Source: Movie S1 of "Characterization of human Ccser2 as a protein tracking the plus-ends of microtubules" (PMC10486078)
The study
The authors cloned human Ccser2, whose mouse counterpart was already known to associate with microtubules, and expressed tagged versions in the human breast cancer cell line MCF-7 to examine where the protein goes in cells and which of its regions matter for this.

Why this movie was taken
It is the live-imaging part of the basic description, complementing images of fixed cells. MCF-7 cells transiently express full-length Ccser2 with GFP fused to its N-terminus, at low levels; cells with high expression were considered separately. The single grey-scale channel shows GFP-Ccser2 (brighter means more signal); microtubules and other structures are not separately labelled. One panel, confocal laser microscope (Fluoview FV1000D), cells kept at 37 °C, one image every 5 s. The file has 150 frames but only about 75 are distinct, so images appear to be repeated; no clock is printed. Scale bar 10 µm.

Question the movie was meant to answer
How is GFP-Ccser2 distributed in a living cell, and does that distribution change over time, and if so how?

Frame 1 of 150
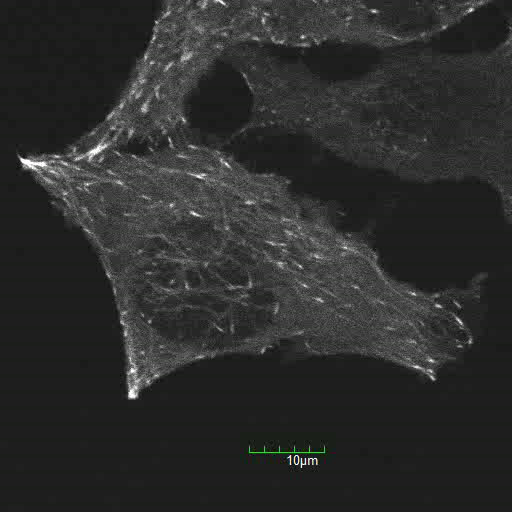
These MCF-7 breast cancer cells have placed GFP-Ccser2 on fine linear structures, over a fainter diffuse cytoplasmic pool. Microtubules are the likely scaffold, since the mouse protein associates with them, but they are not labelled here. In animal cells generally, microtubules are polarised tubulin polymers: plus ends mostly explore toward the periphery, alternating between growth and shrinkage, while some proteins coat the lattice and others gather only on growing ends.

Both patterns may be present now. The central cell carries many separate dashes, about 1–2 µm long and roughly aligned with its long axis, resembling the comets of plus-end-tracking proteins. Fainter, longer, curved filaments cross its darker central region, probably over or under a nucleus that largely excludes the protein. Signal is strongest at the pointed corners, where filaments converge and many ends could be crowded together, and it also lines the concave edges. The neighbouring cell above has similar dashes, while another beside it is dimmer and mostly diffuse, probably expressing less.

A still image cannot separate growing ends from stable microtubule segments, or even from elongated adhesions or actin bundles. Imaging every 5 s tests this: comets should advance along their axes and disappear, whereas adhesions should stay nearly fixed.

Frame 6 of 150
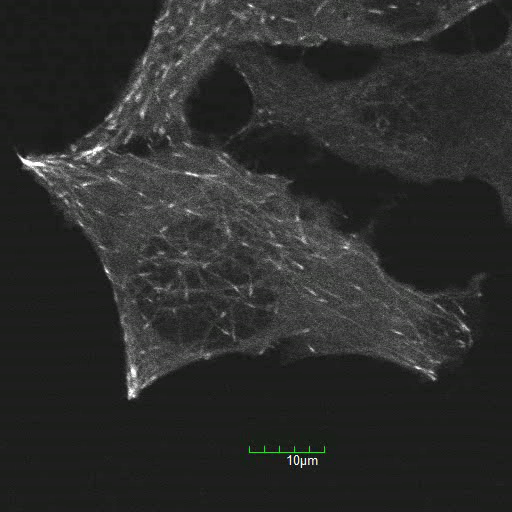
GFP-Ccser2 is redistributing along its linear scaffold within seconds, while the cells barely change shape. These two frames are one acquisition step apart, nominally 5 s. In that step many cytoplasmic dashes have vanished, shifted or appeared in new places, still roughly aligned with the cell's long axis. The bright dash just above the nuclear region has dimmed and its brighter end has shifted about 0.7 µm along its axis, leaving a faint tail. Over the nuclear region, a short upright dash has become a line whose end lies about 1.5 µm closer to the lower margin. A nearby spot has not moved, so the whole cell has not drifted. Focal adhesions or actin bundles as the main substrate are now less likely, since few would rearrange this widely so fast.

The turnover fits growing microtubule ends: MCF-7 microtubules grow at about 0.3 µm/s [PMC2885362, PMC6098095], which would move a comet about 1.5 µm, its own length. In one step that is too far to match most dashes, so direction remains unproven. Other filaments crossing the nuclear region are also rearranged, through bending, binding turnover or a slight focus shift. The pointed corners stay enriched, perhaps because arriving ends replace those lost.

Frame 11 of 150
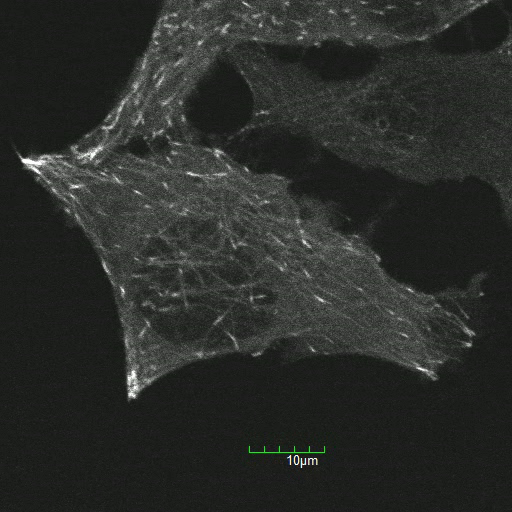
GFP-Ccser2 keeps turning over on its linear scaffold, and this step gives the first hint of direction. All the change falls in one acquisition step. In the arm of the central cell that tapers away from the nucleus, several dashes have plausible partners displaced 1–1.5 µm along their axes, toward the arm's tip. At the nominal 5 s, that is 0.2–0.3 µm/s, matching mammalian plus-end growth. If the pairings are right, Ccser2 probably rides growing ends, binding new polymer and leaving older lattice; sliding of whole microtubules is not excluded.

Not all the signal behaves as compact comets. Below the edge facing the other cells, a bright dash with a tail is now a curved line about 5 µm long. Wavy segments cross the nuclear region, and a hooked one lies along the neighbour's outer margin. These fit bent microtubules with some lattice binding, though closely spaced comets could blend together. The corners stay enriched while the cell outline barely moves.

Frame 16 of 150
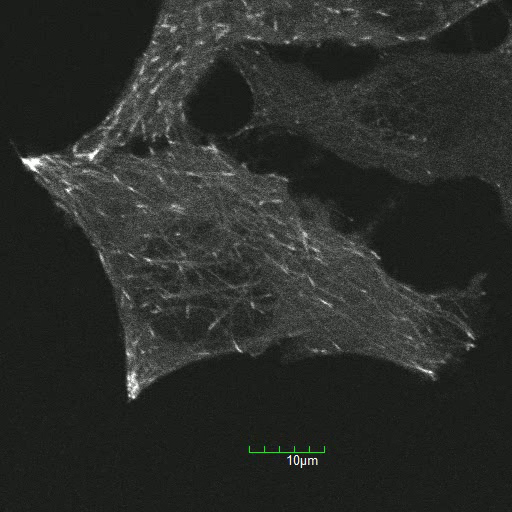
GFP-Ccser2 keeps advancing over another acquisition step, and the likely movements now point toward more than one edge. In the tapering arm, two dashes have plausible successors about 1 µm closer to the tip. Below the nuclear region, a slanting dash has moved a similar distance to the cell's lower margin. Over the nuclear region itself, an upright filament and a slanting one each carry a bright end about 1 µm closer to that margin, and a dash beside the outer concave edge has moved as far in the same general direction. Drift of the whole cell would not produce these differing directions while the outline holds still. Outward microtubule growth is the simplest reading, though transport of short microtubules remains possible.

The line behind the upright filament's end has faded, leaving a short segment at the end itself. The roughly 5 µm curved line is now fainter and straighter, with its brightest part at the end nearer the arm. Both changes suggest signal lost from older lattice and kept near a growing end, though focus shifts could contribute. The dimmer cell also shows a few small dashes, so it is not purely diffuse.

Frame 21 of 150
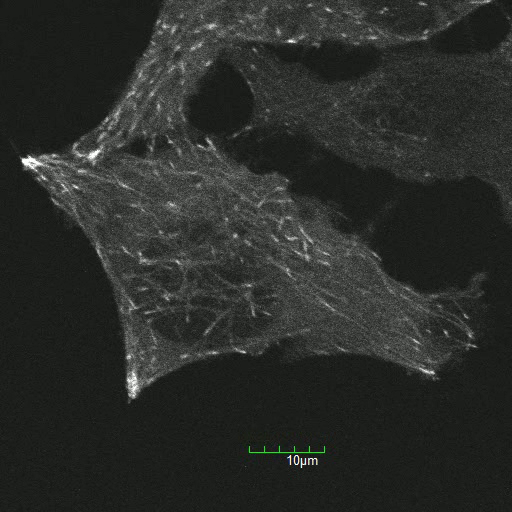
GFP-Ccser2 keeps its overall pattern while individual segments advance, fade or bend, so the distribution looks steady although its parts turn over. Over the nuclear region, a slanting segment's bright end has advanced about 1 µm toward the lower margin, and a short segment nearby has lengthened downward by a similar amount. At the nominal 5 s per image these advances are about 0.2 µm/s, within the range expected of growing microtubule ends. A long crosswise filament there remains, supporting some binding to persistent lattice as well as to probable growing ends. The dash that had reached the lower margin now lies almost flat along it; a growing microtubule deflected by the cortex would do this, though a different one could have taken its place.

Beneath the edge facing the other cells, crossed and hooked segments have appeared, probably buckled or crossing microtubules.

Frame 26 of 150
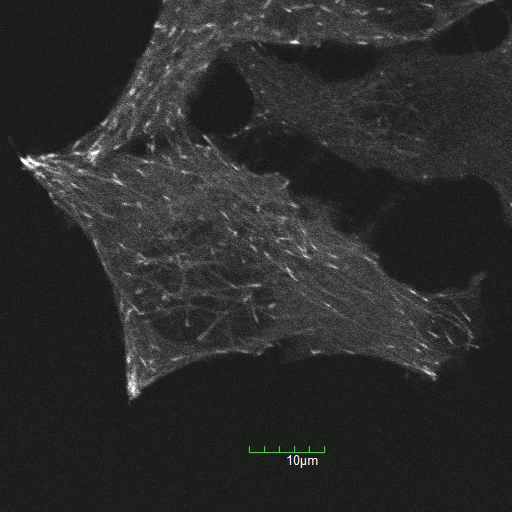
GFP-Ccser2 continues to mark advancing filament ends, and one filament over the nuclear region can now be followed through several consecutive images. The slanting segment's bright end has moved a further 1–1.4 µm toward the lower margin, with a faint line still trailing behind it. It has covered about 4 µm in the last four images, close to 0.2 µm/s. The short vertical segment beside it and another toward the arm have extended in the same direction. A tip that advances while its trailing line stays in place favours microtubule growth over sliding of whole filaments, and the faint trail suggests weaker lattice binding behind the end.

The crosswise filament persists, but its bright hooked end has dimmed, so Ccser2 is probably lost where growth has paused or ended, though bending out of focus could do the same. The hooked segments beneath the edge facing the other cells have partly given way to straighter dashes, and the pointed corners stay enriched.

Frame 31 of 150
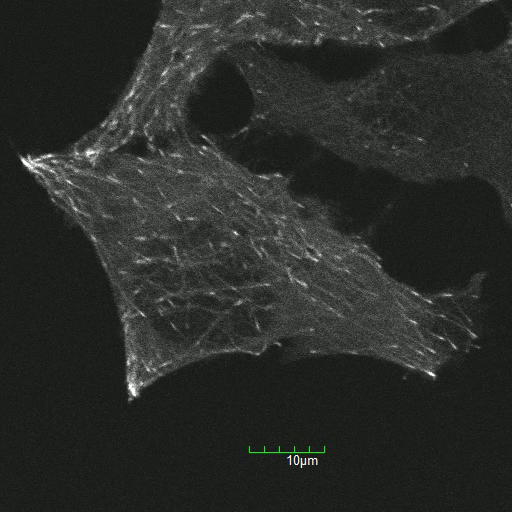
GFP-Ccser2 stays concentrated on filament ends that keep advancing, but neighbouring ends over the nuclear region now behave differently. The short segment nearer the arm has moved about 1 µm further toward the lower margin and remains bright. A crosswise filament's tip has advanced a similar distance toward the arm, with a faint line several micrometres long behind it. Cell drift or a focus shift would not readily move neighbouring tips in different directions, so microtubule growth remains the best reading.

By contrast, the slanting filament followed earlier has gained only about 0.8 µm and its end has dimmed as it nears the lower margin, while the small vertical segment beside it has shrunk to a faint spot after slowing. These ends are probably slowing or pausing, since tip trackers generally leave ends that stop adding tubulin, but tilting out of focus could look the same. No shortening is clear. Nearer the outer concave edge, a new short dash has appeared with the opposite slant.

At the arm's tip, curved filaments have given way to straighter ones fanning toward the edge. The pointed corners stay enriched.

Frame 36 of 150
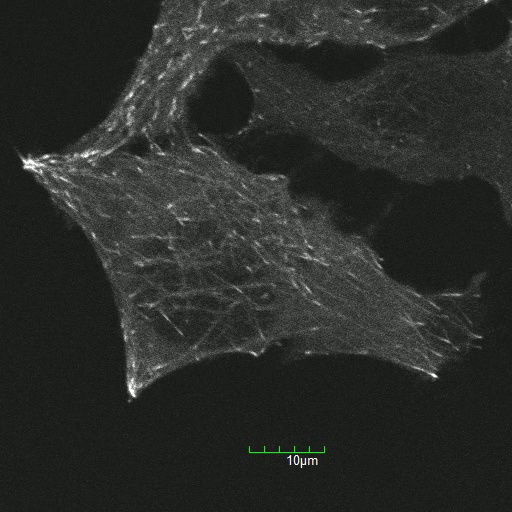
GFP-Ccser2 fades from one filament end near the cell margin while a different filament lights up beside it. The slanting filament followed until now is only a faint line, with a weak spot about 0.4 µm further on, just inside the lower margin; its growth has probably slowed there. Nearer the outer concave edge, the short dash with the opposite slant has become a bright line about 4.5 µm long, its tip roughly 1 µm closer to the lower margin. One end growing for 5 s accounts for the tip's advance but not for all of the new length, which lies mostly behind it. Ccser2 therefore probably also decorated a stretch of existing polymer, or a bent part came into focus.

The neighbouring end nearer the arm has moved a further 1.3 µm, almost to the lower margin, and is dimmer. At the arm's tip, ends have advanced roughly 0.5–1 µm, while signal in the side projection forms a longer, straighter line.

The dimmer cell shows faint, thin lines, suggesting that weak filament binding is not confined to the brighter cells.

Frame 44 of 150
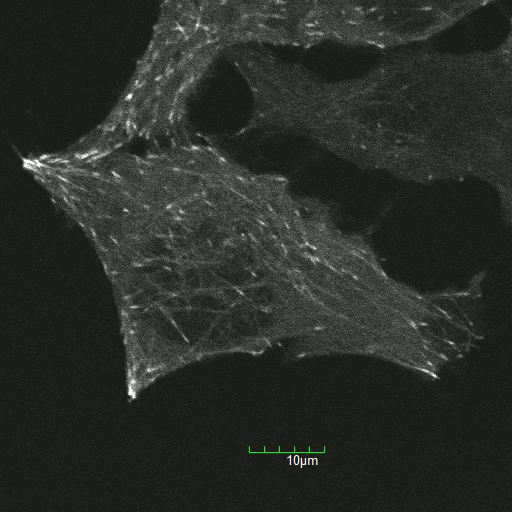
GFP-Ccser2 marks an end that is advancing on the newly lit slanting filament over the nuclear region. Its tip has moved about 1.1 µm further toward the lower margin in one image update, and signal at the filament's older end is weaker. Microtubule growth explains this tip better than a shift in focus, although bending may still contribute to its length. The filament followed earlier, with the opposite slant, persists only as a faint line. The one nearer the arm, whose end had almost reached the lower margin, has faded along most of its length, probably through loss of binding, shortening or a tilt out of focus.

In the cell above, several dashes in its narrow part have likely successors 1–1.5 µm closer to the contact with the central cell. Microtubule ends there probably grow toward the cell edge too.

Not every mark advances: one spot in the upper part of the central cell holds its position while a line now extends from it. Long, faint filaments also converge on the still-enriched left corner, supporting some lattice binding alongside probable end tracking.

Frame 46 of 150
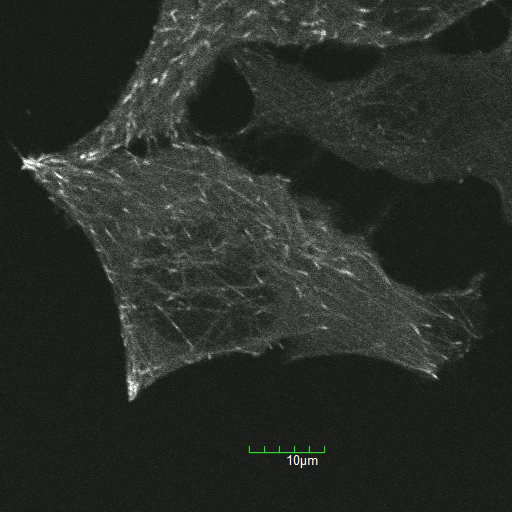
GFP-Ccser2 follows the slanting filament over the nuclear region as it keeps growing: its tip has moved about 0.9 µm closer to the lower margin, leaving a fairly even line roughly 7 µm long. At the nominal 5 s per image this is about 0.2 µm/s, the same pace as in the two preceding images, so growth has been steady so far. That is somewhat slower than the 0.27–0.31 µm/s measured for microtubules in other MCF-7 cells [PMC2885362, PMC6098095]. The evenly marked line supports some lattice binding behind the tip.

Near the lower margin, at the base of the arm, another dash has a likely successor about 1 µm closer to the arm's tip. Many dashes in the narrow part of the cell above have been replaced, too densely to pair reliably.

Two spots in the upper part of the central cell have not moved, while the line extending from one has faded. They could be paused ends, lattice patches or small non-microtubule accumulations, so stationary and moving pools seem to coexist.

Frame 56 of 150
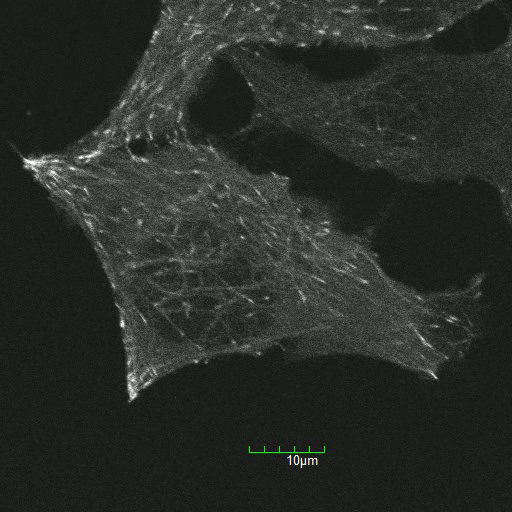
GFP-Ccser2 now lights up the length of old filaments as well as advancing ends. The slanting filament over the nuclear region has extended about 1 µm to the lower margin, mostly in the first of two image updates. Its tip then hardly moved and the signal dimmed, but a thin line about 8 µm long stayed, with one small bright spot partway along it. Probably microtubule growth stalled at the cortex: the tip-bound pool left, while weaker lattice binding persisted. The mouse protein likewise weakens at ends that pause [PMC9974511]. The curved mesh now visible over the nucleus fits lattice binding too, though a slight focus shift could also reveal it.

Elsewhere growth continues. In the arm, a dash has a likely successor about 2 µm closer to the tip, and near the tip a short mark has become a bright line ending about 2 µm further out. Over two updates, both imply about 0.2 µm/s.

One of the two static spots remains but has faded, suggesting slow loss of bound protein. The dimmer cell shows a fine mesh and a few dashes.

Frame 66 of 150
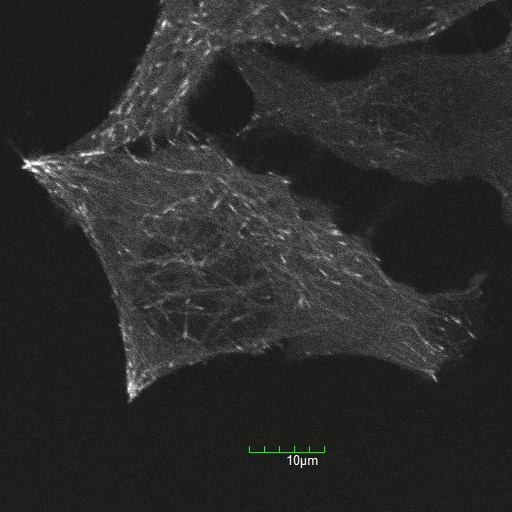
GFP-Ccser2 now marks long stretches of some filaments while its compact dashes keep turning over, so end enrichment and lattice binding probably coexist on one network. In the upper central cell, a hooked mark at the gap beside the neighbour and a separate dash have become one curved line about 11 µm long. Their facing ends barely moved before the 2–3 µm space between them filled, which fits new binding to an existing microtubule or a bent segment entering focus better than rapid growth along the whole line. At the upper edge of the nuclear region, a short dash has likewise become a longer curve.

The slanting filament that reached the lower margin first gained a bright dash on its lower part, perhaps a second end growing along the same track. By the second update its middle had faded, leaving a stretch near the margin that meets the bright tip of an upright filament. Lattice signal there lasted only some seconds, through shortening, unbinding or tilting. The remaining static spot has also become indistinct.

The left corner stays strongly enriched, with faint filaments fanning from it, so the overall pattern outlasts its parts.

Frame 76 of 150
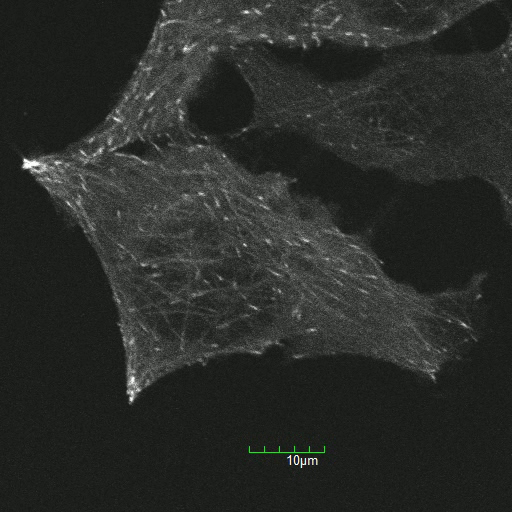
GFP-Ccser2's bright labelling of a long filament is short-lived, but a faint label outlasts it. The roughly 11 µm curved line in the upper central cell lost its middle at the next image update. A bright stretch of about 5 µm now remains beside the gap, with a faint line continuing along the rest of the course. The underlying filament therefore probably persists, and its brightness changes through binding lasting only seconds or bending through the focal plane.

Below the nuclear region, a near-vertical filament has moved its tip nearer the lower margin and then lost the bright mark while keeping a faint line, as expected if growth stopped and the end-bound pool dispersed. Near the arm's tip, a bright mark has a likely successor only about 1 µm further out after two updates, so this end advances at about 0.1 µm/s, slower than those over the nucleus.

A small projection facing the neighbour lengthened by about 1 µm while losing its bright dash, so local protrusion does not require sustained Ccser2 there. The left and lower corners remain enriched, while the arm's lower corner has become less distinct.

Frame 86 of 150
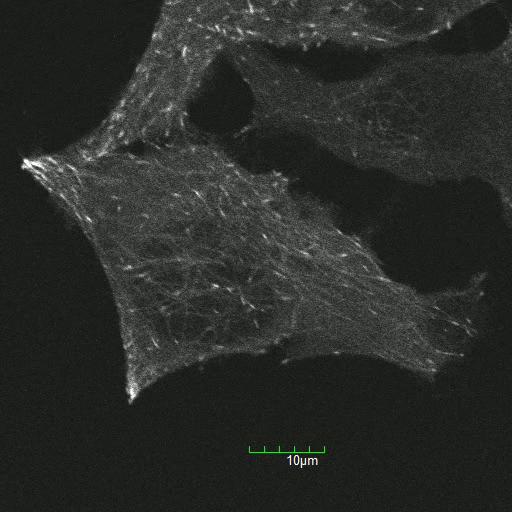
GFP-Ccser2 continues to track advancing ends, while some filaments hold a weaker signal along their length. At the left end of the long crosswise filament over the nuclear region, the bright mark has moved about 2 µm toward the outer concave edge in two image updates, covering most of that in the first. This averages about 0.2 µm/s at the nominal 5 s, consistent with microtubule growth that then slows. The faint line behind it persists throughout, so lattice labelling is brief on some filaments but lasts on others.

Near the lower pointed corner, a faint line has gained a bright dash, which then moved about 1.3 µm toward the margin, probably as growth resumed. Nearer the arm, a slanting line has become a broken row of dashes, perhaps several ends following one bundle, or a bent filament partly out of focus.

The left corner remains enriched, now with distinct lines trailing along its edge.

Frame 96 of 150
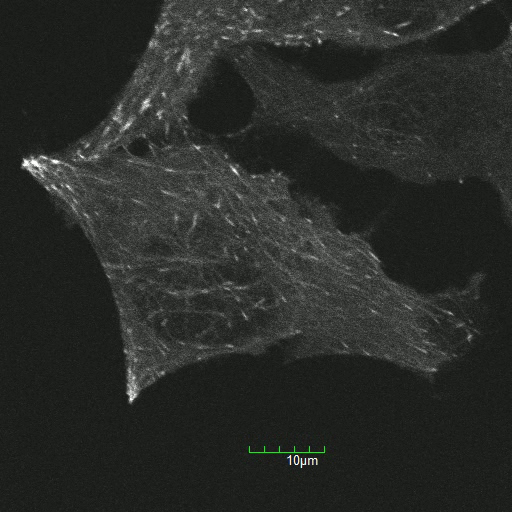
GFP-Ccser2 loses its compact mark as a filament end reaches the cell edge. In the first of two image updates, the bright left end of the crosswise filament became a short row of dashes, its foremost part roughly 1 µm further on but still short of the outer concave edge. By the second, an evenly faint streak reached the edge and only one dim spot was left in the old place, while the long faint line behind persisted. Growth that stalls at the cortex, with weak lattice binding outlasting the tip pool, would do this.

Growth also runs from the nuclear region toward the upper side of the cell. A bright dash appeared there where only a faint spot had been, then its tip moved a little over 1 µm away from the nucleus as it lengthened and dimmed, probably a microtubule growing or tilting into focus.

Filaments over the nucleus now trace a partial oval, perhaps bending around it. The small gap between the central and upper cells has rounded to nearly 3 µm, with filaments curving along its rim. These probably bend with the edge, though a slight focus shift could contribute.

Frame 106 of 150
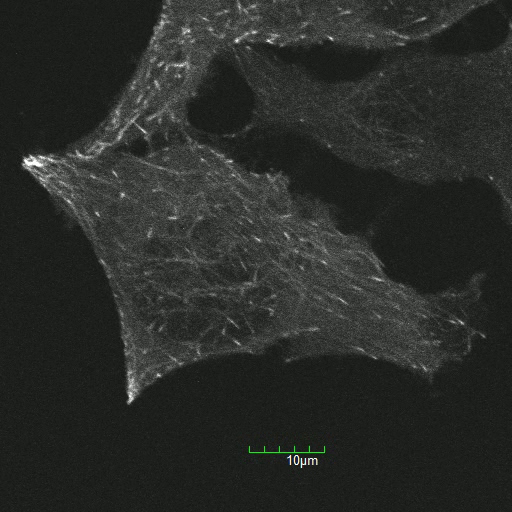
GFP-Ccser2 rides one end that can be followed through both image updates. Starting beside the notch in the lower margin, a bright tip advances about 1.3 µm into the arm in each, with a faint line behind it. That is about 0.25 µm/s and fits steady microtubule growth better than rearrangement of static filaments.

In the narrow part of the upper cell, separate thick dashes first merged into a bright streak, then became a thinner, wavy line reaching the contact. Ends probably grew along a shared bundle, with lattice-bound protein linking them, though bending into focus could contribute. Beside the small gap, a short dash lengthened to about 2 µm, angled across this bundle, so not every filament follows the cell's axis.

Just below the gap, a long filament lost its bright dashes but kept a faint line, again suggesting separate end and lattice pools. The oval over the nucleus has broken into short slanting segments, so it was not a stable cage. The left and lower corners stay enriched, but the arm's lower corner has faded almost to the level of the nearby cytoplasm, so enrichment there is not permanent.

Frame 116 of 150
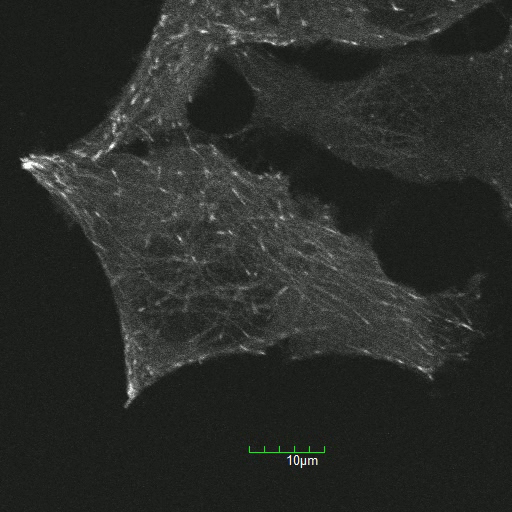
GFP-Ccser2 is lost from some ends that had been advancing, while the weaker label on their filaments persists. The end that had been growing from the notch into the arm moved about 1.2 µm further, then lost its bright tip, leaving a faint line. After about 20 s of nearly constant advance, growth there has probably stalled.

In the narrow part of the upper cell, the continuous wavy line broke into thick dashes at the first image update. At the second, some blended again beside the contact. Several ends crowded on one bundle would do this, so the link between them was transient.

Not all marks move. In the upper central cell, a short dash kept its position through both updates, lengthening only at the second, toward a static spot that dimmed. It could be a paused end or a lattice patch.

The small gap has flattened and spread sideways, perhaps as the bridge between the cells thins. The dimmer cell shows long, crossing filaments. The left and lower corners stay enriched, and the arm's lower corner has begun to brighten again.

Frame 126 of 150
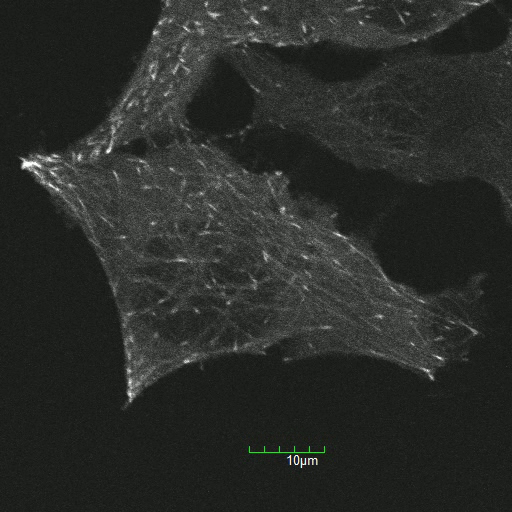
GFP-Ccser2 marks moving, slow and stationary parts of the network side by side. At the arm's outermost tip, a bright mark has moved about 1 µm outward in two updates to where it meets a second line. It is probably a microtubule end reaching the edge, with protein concentrating where ends converge. A faint filament at the base of the arm has regained a bright end, consistent with resumed growth.

A slanting dash nearer the outer concave edge has advanced about 1.2 µm over the two updates, roughly 0.12 µm/s, away from the left corner and toward the cell interior. Not every probable growing end therefore heads outward. By contrast, the short dash in the upper central cell still has not moved, although the line extending from it first brightened and then faded. A lattice patch or a paused end suits it better than steady tracking.

In the upper cell's narrow part, thick dashes have again blended into a wavy line with a bright tip at the contact, so this linking recurs on what is probably a shared bundle. Along the arm's edge facing the neighbour, separate marks now form a long curved line, through lattice binding or bending into focus. The arm's lower corner is bright again.

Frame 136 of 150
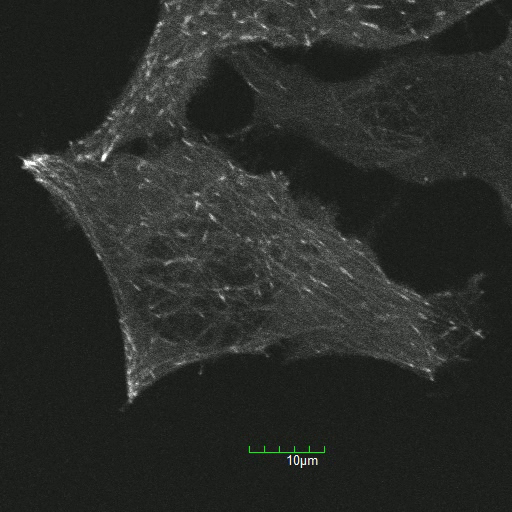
GFP-Ccser2 disperses from some filament ends while one crowded site holds on to it. At the base of the arm, the filament that had regained a bright end advanced roughly 1 µm at the first of two image updates, then lost most of its signal at the second; growth probably resumed only briefly, though tilting out of focus could look similar.

In the upper cell's narrow part, the wavy line broke into separate dashes, yet its bright end crept about 1 µm over both updates, brightened and stayed concentrated at the contact. That is slower than the freely advancing ends, so several microtubule ends probably crowd there, replacing one another or growing slowly.

The slanting dash near the outer concave edge advanced a further 0.7 µm inward, then dimmed to a faint mark, as expected of a slow end that stops growing. The short dash in the upper central cell, in place for about 25 s, faded at the first update, so a stable patch no longer suits it; a paused end or transient lattice binding fits better. New bright dashes above the nuclear region and the persistently enriched left and lower corners show redistribution without net loss of the overall pattern.

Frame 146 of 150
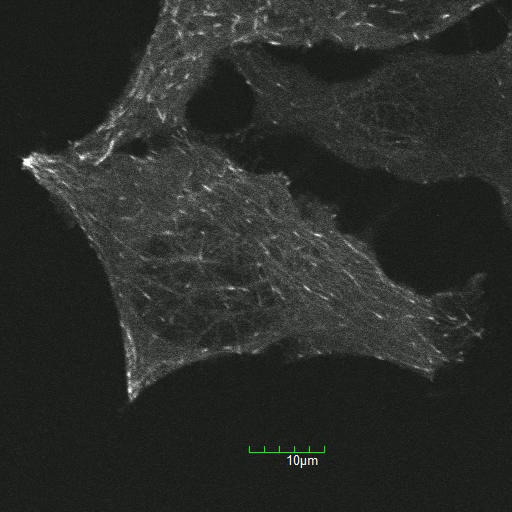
GFP-Ccser2 loosens its concentration at the contact I described as holding on to it. There, the compact bright tip hardly moved at the first of two image updates but lost some of its prominence. At the second, it became an evenly marked, curved line about 4 µm long, ending about 1 µm further out. Ends probably stalled, then one grew or slid along the edge while protein spread along the lattice.

Over the nucleus, a crosswise segment about 4 µm long advanced its bright left end roughly 0.6 µm toward the outer concave edge. At the second update that tip was gone, and a blurred bright stretch lay within a faint line about 10 µm long. The first change fits growth at one end. The second does not, so lattice binding or bending into focus is likelier for the longer line. A dash crossing it has likely successors about 1.5 µm closer to the lower margin at each update, consistent with continued growth.

The bright dashes above the nuclear region formed a brief fork, probably crossing filaments, then dispersed. The left corner remains strongly enriched, so the cell keeps its pattern while individual marks turn over.

